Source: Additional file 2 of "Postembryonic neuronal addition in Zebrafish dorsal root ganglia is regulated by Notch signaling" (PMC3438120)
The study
The authors use transgenic zebrafish, live imaging, cell labelling and conditional inhibition of Notch signaling to ask how neurons are added to the dorsal root ganglia (DRG), groups of sensory neurons and glia beside the spinal cord that come from neural crest.

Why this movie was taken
It is part of the description of neural crest cell behaviour while the DRG first form. A living, anaesthetised wild-type embryo carrying Tg(sox10:nlsEos) was mounted in agarose. The transgene puts the fluorescent protein Eos in the nuclei of neural crest cells and their sox10-expressing derivatives, so each bright spot is a nucleus; the protein is stable and can persist. Single grayscale panel of confocal projections, one every 10 min for about 23 h; the printed clock (h:min) runs from 00:00 to 23:10. The caption gives the start as 18 hours postfertilization; a related figure legend implies 15, so the exact age is unsure. Orientation is not labelled. Scale bar 25 µm.

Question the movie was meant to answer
How do labelled neural crest cells behave over time in and around the region where a DRG forms?

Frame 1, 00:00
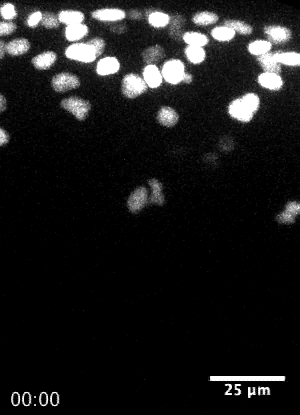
Neural crest cells are at an early stage of dispersal here, with most still gathered at what is probably the dorsal edge of the neural tube and a few already on the way down. In zebrafish trunk, crest cells are known to leave the dorsal neural tube and move ventrally in segmental streams between neural tube and somite. Some stop beside the spinal cord and become DRG neurons and glia, while others continue to form sympathetic neurons, Schwann cells or pigment cells. Notch signalling between neighbours helps decide which become neurons, but this embryo is wild type, so the movie shows the undisturbed behaviour: who arrives, stays, divides or leaves.

nlsEos marks only nuclei, so protrusions and fates are invisible, and brightness reflects accumulated protein and depth as well as sox10 expression. The crowded dorsal band, many of its nuclei elongated along it, fits a premigratory or just-emerging population. Below it, nuclei thin out into short files and single cells, and two pairs lie about 60 µm ventral to the band and roughly 50 µm apart, about one segment, so they are probably leaders of neighbouring streams. No compact cluster yet occupies the intermediate level where a DRG would be expected, so the ganglion has apparently not assembled.

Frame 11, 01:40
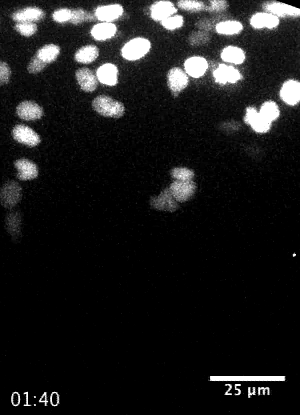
Neural crest cells are joining one another along segmental paths, and a follower has caught up with its leaders. A single cell that began between the dorsal band and the central leading pair hardly moved for the first half hour, then moved ventrally at roughly 0.6 µm/min and reached the pair by about 01:10, forming a group of at least three nuclei. The pair held its level, though one nucleus slid ventrally past the other and then flattened, so this stop may be where a ganglion begins. It could also be a pause before further migration.

Most cells nearer the band stayed close to it, so departure is staggered. The embryo shifted about 13 µm along its axis near the end, which carried the neighbouring leader out of view and brought in a single file of nuclei about 50 µm from the group, supporting segmental streams. The lobed bright nuclei may be overlapping cells, so I would not call divisions.

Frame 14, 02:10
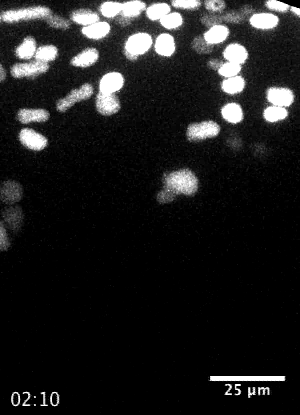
Neural crest cells are now proliferating while they disperse. Two cells dividing near the dorsal band correct my earlier caution about the lobed nuclei: one condensed into a narrow bar by 01:50 and formed a close pair by 02:00. The other split into two small, compact bodies about 11 µm apart by 02:00, and the daughters had rounded out by 02:10. Division thus adds cells before any ganglion is recognisable.

A new follower is heading toward the central group. Its nucleus drew out a thin ventral tip at 01:50, advanced more than 10 µm in the next ten minutes and about 7 µm in the ten after that, and by 02:10 lay across its path, still nearly 20 µm short. Probably the cell pulled its nucleus through a tight space and slowed as it came out; its former neighbour retreated dorsally, perhaps by contact repulsion.

In the adjacent stream, one nucleus apparently overtook two dimmer ones, so leadership is not fixed. The central group stayed at its level, its nuclei overlapping more, which fits stopping but does not prove it.

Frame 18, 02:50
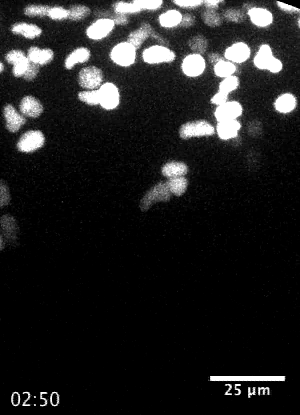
Neural crest cells in the central group are beginning to behave differently from one another. The overlapping nuclei have resolved into two compact ones that keep their level and a dimmer third that stretches ventrally, its tip advancing about 5 µm, mostly in the last ten minutes. That cell is probably resuming migration while the other two stay, so the stop may not hold every member; it could still relax back.

The follower has not closed the gap. Its nucleus rounded up, then flattened crosswise again at nearly the same level, perhaps waiting on the cells ahead. Cells behind it are closing up. The leading cell of the dorsal file, a daughter of one of the recent divisions, came alongside and lay crosswise as a bar by 02:40; at 02:50 two stacked nuclei were there. This is more likely an arrival than another division. The cell was born only about 50 minutes earlier, whereas trunk crest followers elsewhere cycle in roughly 14 hours [PMC9129880]. One of two cells beside the file had also drawn its nucleus out toward it at 02:40 and was gone from its place at 02:50, about 15 µm away. The next nucleus in the file is drawn thin as if squeezing ventrally. The stream therefore seems to gain cells from its side as well as from the dorsal band.

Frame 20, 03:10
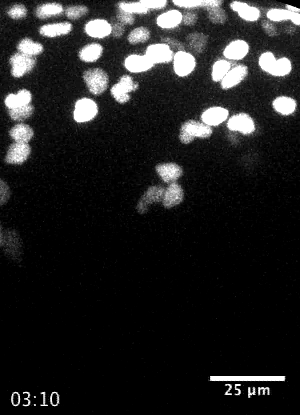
Neural crest cells are rearranging within their streams more than advancing, and the two visible streams are out of step. In the adjacent stream, scattered cells have lined up into a single file whose lowest bright nucleus moved about 4 µm ventrally, mostly in the last ten minutes. A dimmer nucleus farther ventrally advanced about 5 µm, so this path still carries migration.

The central stream has thinned. The two cells stacked at 02:50 now sit side by side about 9 µm apart, so the presumed newcomer has taken a place beside the leading cell of the file. The thin nucleus behind them drew back dorsally beside its neighbour, so it was not committed to following. The crosswise follower still waits. In the leading group, the dim cell's tip barely advanced, weakening my idea that it is leaving; the lower compact nucleus settled about 3 µm ventrally instead.

Between the streams, a bright cell apparently slipped past its dimmer neighbour, and the two then separated, possibly by contact repulsion. The neighbour's lobed nucleus could be deformed, dividing or dying.

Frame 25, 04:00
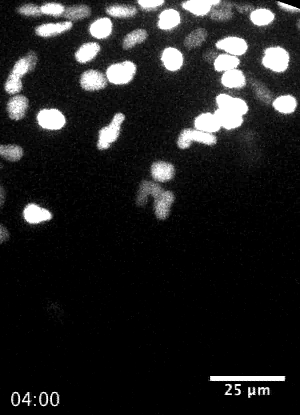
Neural crest cells in the adjacent stream are now dispersing past one another, and one overtakes its neighbours in a burst. A bright cell lingering beside a dimmer one stretched along the path, covered roughly 35 µm ventrally between 03:30 and 03:50, then nearly stopped close to the central group's level. This could be a second ganglion site, or only a pause. A very dim cell kept travelling over 20 µm farther ventrally and slowed as it faded, so this path also delivers cells beyond that level; its fate is unknown.

The lobed nucleus I suspected might be dividing or dying stayed single, then elongated and moved about 12 µm ventrally in the last ten minutes, so it belongs to a migrating cell probably deforming as it squeezes through.

In the central stream, bright cells have crowded into a chain behind the crosswise follower, which still has not joined the leading group. The dim group member's tip drew back, so it was probably probing rather than leaving.

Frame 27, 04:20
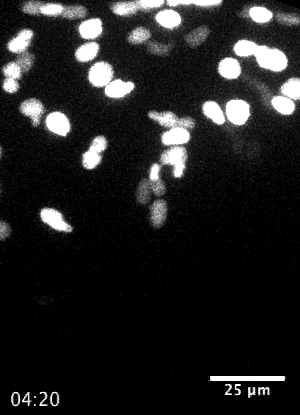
The central neural crest group is now growing both by recruitment and, apparently, by division. Its uppermost nucleus, round and compact at 04:00, narrowed and brightened by 04:10. By 04:20 two short parallel bars lay about 8 µm apart in its place, as expected for separating chromosomes. The dorsal ends of one bar are covered by an arriving nucleus, so the daughters still need to round out.

That arrival is probably the crosswise follower, which crept at first, then moved about 9 µm in the last ten minutes and ended its long wait. A bright cell advanced close behind it, so the chain may have been held up by its leader.

A dimmer cell that had stayed dorsal to the lobed one moved about 10 µm ventrally, pointed toward this path at 04:10 and has probably joined it, an 18 µm sidestep, while a bright cell crossed the opposite way. Stream membership therefore looks flexible. The formerly lobed cell kept to its own path between the streams, creeping about 8 µm ventrally. The dim member now resolves into two bodies, so its "probing" tip may have been a second nucleus.

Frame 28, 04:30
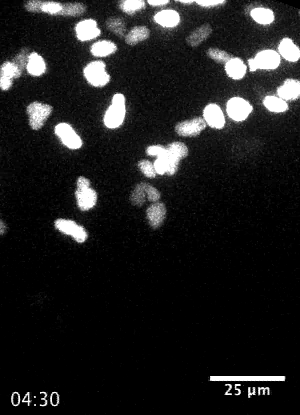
The central neural crest group is gaining cells quickly now that its queue has been released. Two of the queued nuclei, about 10 µm dorsal to it at 04:20, have apparently run down into the group, and at least four or five nuclei now overlap in a compact knot. Overlap makes individual matches tentative. One presumed daughter has changed from a short bright bar into a rounder, dimmer nucleus about 3 µm away, as expected when chromosomes decondense and the nucleus reforms, so division is now better supported; its sister is hidden in the knot. The dim cells just ventral held their level, so arrivals are piling up behind them rather than pushing through.

The adjacent stream is moving too. The formerly lobed cell burst forward about 14 µm, its narrow lobe trailing, and closed to about 12 µm from the bright leader, which moved roughly 7 µm. That leader's stop was therefore probably only a pause. A bright cell between the streams turned lengthwise and moved about 7 µm ventrally, probably as it began migrating.

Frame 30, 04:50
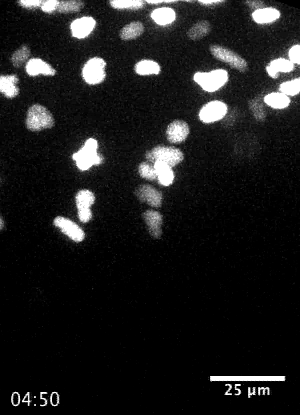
Neural crest cells are converging into both streams from the dorsal side. Two bright cells that were about 17 µm apart above the adjacent stream moved together and now overlap in one star-shaped outline. The dorsal one covered about 8 µm every ten minutes and the other roughly half that, and they were separate at 04:40, so this is meeting or crossing, not mitosis. Ahead of them, the lobed nucleus crept ventrally and its narrow lobe switched from trailing to leading, which fits a soft nucleus being pulled forward through a gap. It nearly touches the former leader, which stayed put, so the leader's pause continues.

The central group has loosened into a short column. A moderately bright follower advanced about 4 µm, mostly early, and rounded up just above it, while bright dorsal cells moved in to replenish the queue. The ventralmost dim nucleus narrowed and extended about 3 µm, weakening my view that arrivals pile up behind a fixed front. The second dim "body" has merged into one oval, so that cell count remains unsure.

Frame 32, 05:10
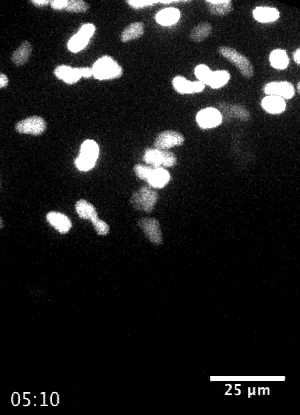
Neural crest cells are changing places at the front of the adjacent stream while the central column keeps recruiting. The bright former leader ended its pause by withdrawing about 4 µm dorsally and sideways in the first ten minutes. The lobed nucleus then stretched into a dumbbell, and its narrow leading lobe slid about 6 µm obliquely ventrally, past the leader. This fits contact repulsion followed by a cell pulling its nucleus through a gap, though protrusions are invisible. A very faint nucleus persists about 25 µm farther ventrally, probably the cell that ran ahead earlier.

The overlapping pair behind them stayed together at one level, so they were not simply crossing.

The central column gained contact with its waiting follower, which moved about 4 µm and flattened against it. Above, a bright cell from between the streams moved about 14 µm, mostly along the body axis, to join the queue. The ventralmost dim nucleus crept only 2 µm, so the column grows mainly by arrivals from behind.

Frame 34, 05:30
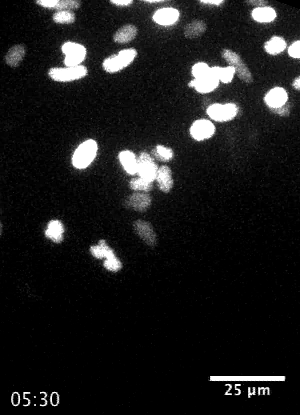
The central neural crest group is now recruiting a cell from the adjacent stream. The bright pair that met there has apparently parted: by 05:20 one nucleus had drawn out into a dumbbell pointing toward the central column, and by 05:30 a compact nucleus lay against the column, about 13 µm from the pair. This corrects my impression of lasting contact and suggests that the stop draws cells from beside it as well as from behind. The shape fits a cell pulling its nucleus through a narrow gap, then rounding up on arrival.

The column's upper part has packed into a broader cluster, while its two ventral dim nuclei held their level. Its small bright nuclei could reflect division or overlap.

In the adjacent stream, the lobed nucleus shortened, then elongated again, advancing about 14 µm past the central group's front while its former leader rounded up and stayed. Thus some cells gather as others continue. Dorsally, a bright cell joined the queue, probably from a nearby pair.

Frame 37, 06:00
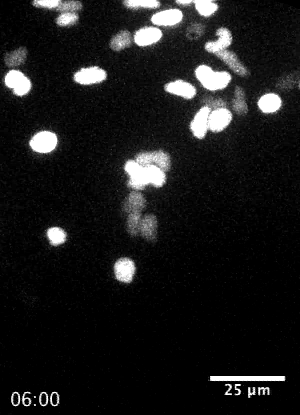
The central neural crest group is holding its level while probably sending a cell ventrally, so arrival there does not guarantee staying. A nucleus on the cluster's flank slipped past the upper dim nucleus and by 06:00 lay beside the lowest one, about 16 µm down, with most of the move between 05:40 and 05:50. The cell dimmed on the way, probably by moving deeper. Division of the lowest dim cell is an alternative, but the emptied flank favours migration.

Recruitment has slackened. The recently joined bright cell apparently stayed, but its former partner withdrew about 14 µm along the body axis, mostly after 05:40, so my idea that the stop draws in cells from beside it does not hold for every neighbour. The queued cells hardly advanced, and a more dorsal pair split in opposite directions, possibly by contact repulsion.

The lobed runner moved obliquely beneath the central column, mainly in the first ten minutes, then stopped as its nucleus rounded, as if released from a tight passage.

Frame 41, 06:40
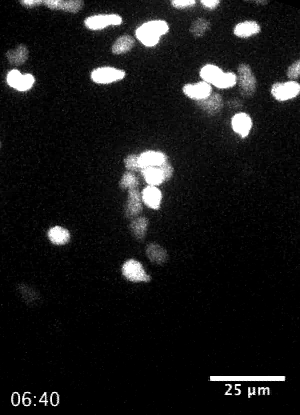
The central neural crest group has resumed recruiting while its ventral end disperses. One queued cell paused until 06:10, then covered roughly 20 µm in twenty minutes, lying crosswise against the group's dorsal flank at 06:20 before packing in. The slackening I noted was therefore brief.

A cell from the neighbouring side moved about 9 µm into the vacated place and met the remaining queued cell. At 06:30 one nucleus had drawn out a thin tip away from the contact; by 06:40 it had apparently moved about 14 µm off along the body axis, possibly by contact repulsion. The newcomer probably took its place.

Within the group, overlapping bright nuclei separated, one settling about 8 µm ventrally; this is more likely rearrangement than division. One of the two dim ventral cells moved another 9 µm, mostly before 06:20, strengthening the case for onward migration. The runner stayed nearly still, while the withdrawing partner left view along the body axis, so it was not recruited here.

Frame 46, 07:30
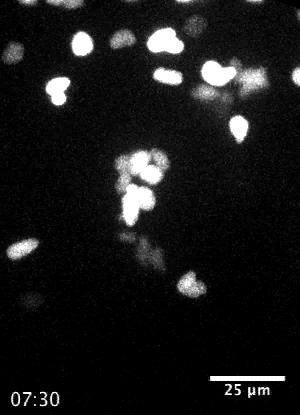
A neural crest cell has now run through the central group instead of stopping at its dorsal edge. The bright cell dorsal to it first sidestepped into line, advanced about 10 µm by 07:00, stretched as it met the group at 07:10, and overlapped it at 07:20. By 07:30 a similarly bright, elongated nucleus lay at the group's ventral part, roughly 15 µm farther, while the upper nuclei looked as they had before. It probably squeezed past in another plane, so order of arrival does not fix position. The dim cell ahead flattened and moved ventrally as it came, perhaps nudged by contact, and the dim chain bunched up.

The emptied dorsal space is already drawing in cells from both sides, each moving about 10 µm in the last ten minutes.

Farther ventrally, the runner resumed, covering about 12 µm by 06:50 before slowing and rounding. The paused former leader moved about 13 µm the opposite way along the body axis, so neither has settled.

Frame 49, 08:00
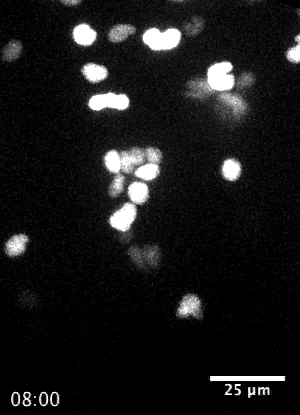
Neural crest cells in the central group are still trading places, even though the group as a whole stays put. The bright cell that ran through the group pushed about 8 µm farther ventrally by 07:50. It then drew back about 4 µm, its long nucleus becoming compact against the round one above, so it has not yet left. The dim cells ahead held their level, which weakens my idea that contact nudges them onward. In the upper part, a bright nucleus flattened and slid about 9 µm along the body axis to the edge while a dim neighbour took the middle, mostly between 07:40 and 07:50. The assembling cluster is therefore still fluid, and contact there does not lock cells in position.

Dorsally, two bright cells converged over the group; one nucleus is now a 13 µm dumbbell lying crosswise, probably squeezing or overlapping another. A cell about 28 µm beside the group descended 14 µm to its level, quickest at first, then rounded without joining. The ventral runner advanced another 7 µm.

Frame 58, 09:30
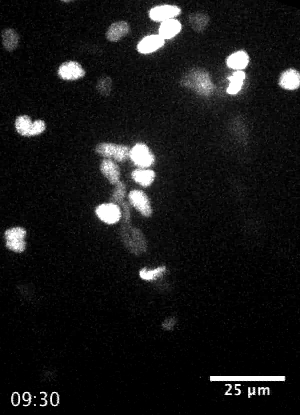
Neural crest cells are again passing through the central group, while others join and stay. The crosswise bright cell dorsal to it had turned lengthwise by 08:20 and threaded into the group at 08:40. By 09:00 a bright, stretched nucleus lay at the ventral side, and by 09:30 it was nearly 25 µm farther. This could be the same cell or the bright neighbour it met, the other having moved to the opposite flank. The earlier run-through cell only probed sideways and stayed.

The cell I said had rounded without joining has now joined: its nucleus tapered, elongated and reached the group by 09:00, so the stop does recruit from beside it.

Dorsally, a nucleus condensed within a dim halo at 08:40, probably nlsEos released as the nuclear envelope broke down, and two close nuclei followed by 09:00, so division continues. The new runner's thin bright bar at 09:30 might be mitosis or squeezing. The older ventral runner dimmed abruptly in the last ten minutes, probably by moving deeper, though death is possible.

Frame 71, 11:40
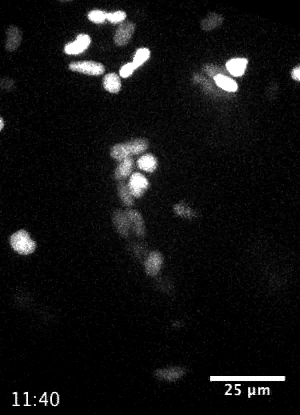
The central neural crest group now sheds cells before its core settles, so this stop looks like a ganglion site that keeps only some visitors, even some already packed in. One bright nucleus of the overlapping dorsal pair separated from its neighbour by 09:50, slid along the dorsal edge, and by 10:30 lay about 26 µm farther along the body axis. Another bright cell reached that edge at 10:10 and withdrew more than 20 µm by 10:40, so contact repulsion may have parted them. Ventrally, the lowest bright member descended about 15 µm by 10:00. From 10:40 the upper nuclei barely moved.

A bright cell on the flank withdrew about 11 µm along the body axis by 09:50, paused, stretched back toward the column, and crossed it between 10:40 and 11:20. At 11:40 only a dim, mottled nucleus marks its new position. The whole field dimmed in that frame, so a changed imaging depth explains this better than reporter shutdown or death.

The older ventral runner brightened again in place at 09:40, which argues against death. The thin bar vanished in that frame, so mitosis or squeezing stays unresolved. Below the group, another cell travelled roughly 40 µm along the body axis in the last hour.

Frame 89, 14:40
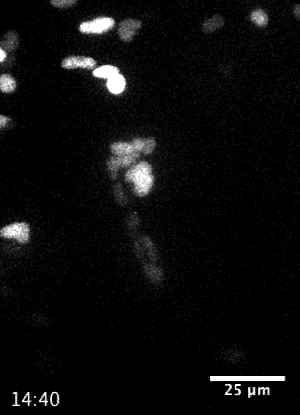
The central neural crest group now behaves like a settled ganglion rudiment: no cell visibly joins or leaves its core over these three hours. The dimmer dorsal nuclei and two brighter flank nuclei keep their level, shifting only a few micrometres, and the bright two merge into one outline by 14:40, so the cells are probably packing closer. Bright cells remain dorsal to it without entering. Ventrally, dim nuclei string out into a thin file, perhaps migrating glial or sympathetic precursors.

Motility continues around the core. One bright cell apparently moved about 24 µm along the body axis between 12:40 and 13:10, crossing the ventral file. Many nuclei at several levels then disappeared together by 13:40, most likely because the imaged depth changed. The lost cells probably lay in another layer, so some earlier "passages through" the group may have been crossings in projection. The mottled nucleus brightened in place by 12:10, which argues against death.

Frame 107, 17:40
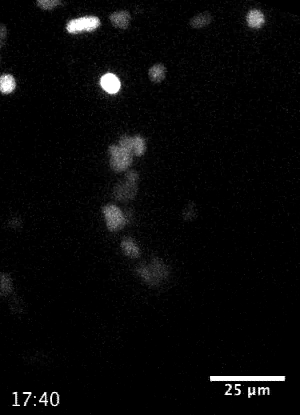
Neural crest cells at the central stop are now sorting into those that stay and those that leave ventrally. The dimmer dorsal nuclei keep their level for all three hours, changing only from a slanted bar to a rounder cluster. The brighter flank nuclei, which I thought were packing closer, are separate from 14:50, mostly hold their level until 15:50, then descend. By 16:30 neither remains at the flank, and by 17:40 both have apparently dropped at least 10 µm. This corrects my view that they belonged to a settled core. A third bright nucleus shows from 15:40, already about 20 µm ventral to them. It brightens over the next twenty minutes although the field as a whole dimmed at 15:40, so it probably came into better view within the file, and no division is needed. Identities among the three become ambiguous as they pass one another.

By 17:40 they form a loose file below the cluster, as expected if DRG precursors remain dorsally while glial or sympathetic precursors continue; fates are not marked.

Dorsally, one round bright cell stays put, while others stretch and slide along the body axis. Several vanish together at 17:40, as the whole field dims and shifts, so they probably left the imaged depth.

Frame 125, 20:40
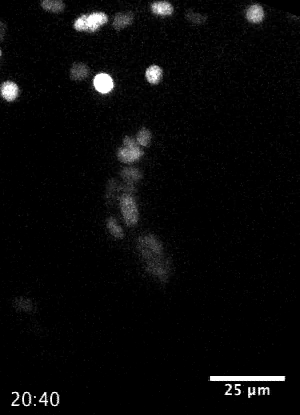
The dorsal cluster still looks like the stable part of the ganglion rudiment, but it probably supplies another cell to the ventral file. A thin nucleus trails from the cluster's underside at 18:10, shows as a distinct elongated body at 18:40, and reaches the file by about 19:40. It has moved roughly 12 µm, mostly after 19:10, which fits a cell squeezing past the dim cells between. It could instead have started among those dim cells, since the cluster shows about three lobes at both ends of the interval.

The file itself reshuffles without lengthening: nuclei stretch, lie side by side and realign, while its dim ventral end keeps its level. This weakens my picture of cells simply leaving. They may be satellite or Schwann cell precursors that stay in contact with the rudiment, though nuclei alone cannot show this. Three compact nuclei at 19:40 could include a division, but the arrival explains them equally well.

Dorsally, the round bright cell still holds its place.

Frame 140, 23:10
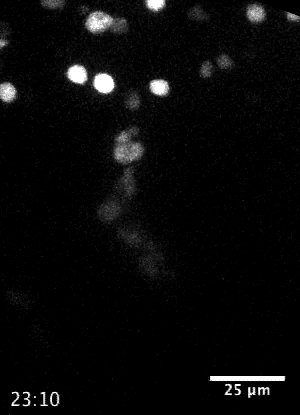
The central neural crest cluster ends the movie as a stable ganglion rudiment with mobile cells ventral to it. It keeps its level for all these hours, slanting into a bar and then rounding into several overlapping lobes. No departure or division is resolvable in it.

In the ventral file, two nuclei alternate between stacked and side by side; one slips about 6 µm ventrally between 22:20 and 22:40. The ventral end still barely advances, supporting contact-keeping glial precursors over cells simply leaving, though fates remain unmarked.

A faint nucleus about 17 µm dorsal to the cluster emerges in place from 22:00. It could be a late recruit, but has not closed the gap. A dorsal cell brightens beside the stationary bright one while the file dims, so changing depth is at least as likely as rising *sox10* expression.

Overall, many crest cells visited this stop and few stayed; nuclei alone cannot show which became neurons.

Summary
Neural crest cells leave a crowded dorsal population, move ventrally in loose streams, and pause at intermediate levels, where a few are finally retained. At 00:00 most cells are dorsal, with two leaders at the central stop. A follower joined by 01:10, but recruitment was uneven: a queue waited until about 04:10, then ran in, and by 05:30 about seven nuclei formed a column. The leaders had paused roughly 15 µm ventral to where the final cluster lies, so later arrivals probably built it. Dorsal divisions (about 01:50-02:10 and 08:40-08:50) and a probable one within the group (04:10-04:30) added cells. From 05:40 to 11:20 cells joined, traded places or seemingly crossed, though some crossings may be overlap of cells at different depths. The group also lost members: between 09:40 and 10:30 one slid away along the body axis and another descended. Movement into the dorsal core then largely ceased. After about 15:50 brighter flank cells descended, leaving a dorsal cluster and a ventral file. The file reshuffled, probably taking one cell from the cluster by 19:40. At 23:10 the compact, several-lobed cluster remains, probably the ganglion rudiment.

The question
The movie answers this partly. It shows that crest cells arrive singly or in queues, pause, exchange neighbours, divide, and either remain, travel ventrally or leave view along the body axis. Comparing 00:00, 04:00, 05:30 and 09:30 shows the pair of leaders becoming a crowded column with cells beyond it; 14:40-17:40 shows departure from the flank, and 23:10 the retained cluster. In other zebrafish embryos, chain leaders form sympathetic ganglia and Schwann cells, while the second and third followers form only DRG [PMC9214262]; the leaders lying ventral to the cluster here would fit, but they could not be followed to the end. The movie does not show which cells became neurons or glia, or what Notch does. Dense overlap, abrupt depth changes (11:40, 13:40, 15:40, 17:40) and ten-minute gaps leave many identities and divisions uncertain.

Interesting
1. Crest cells seem to change streams, and some part after meeting. About 04:10-04:20 one sidestepped roughly 18 µm, at 06:40 another withdrew about 14 µm, and by 10:30 one had left the group itself. Contact repulsion could redistribute cells between segments; trunk crest protrusions are known to collapse on contact [PMC4893160]. I am moderately confident of the exchange, less of repulsion. Photoconverting single Eos nuclei and adding a membrane marker would test both.

2. Nuclei become dumbbells or thin bars during movement, then round up (05:10-06:00, 07:00-08:20). Tight tissue gaps may limit migration speed; in zebrafish neural crest, nuclear deformation scales with tissue confinement [PMC13661264]. The deformation is clear, its cause here is not. Imaging nuclei with matrix and somite boundaries, and altering lamin levels, would test this.

3. The ventral file is dim at 23:10, while scattered dorsal cells stay bright. Depth, dilution by division or falling *sox10* expression could explain this; I am unsure which. Photoconverting all Eos, then measuring new unconverted protein in depth-matched volumes alongside fate markers, would separate continued synthesis from inherited protein.

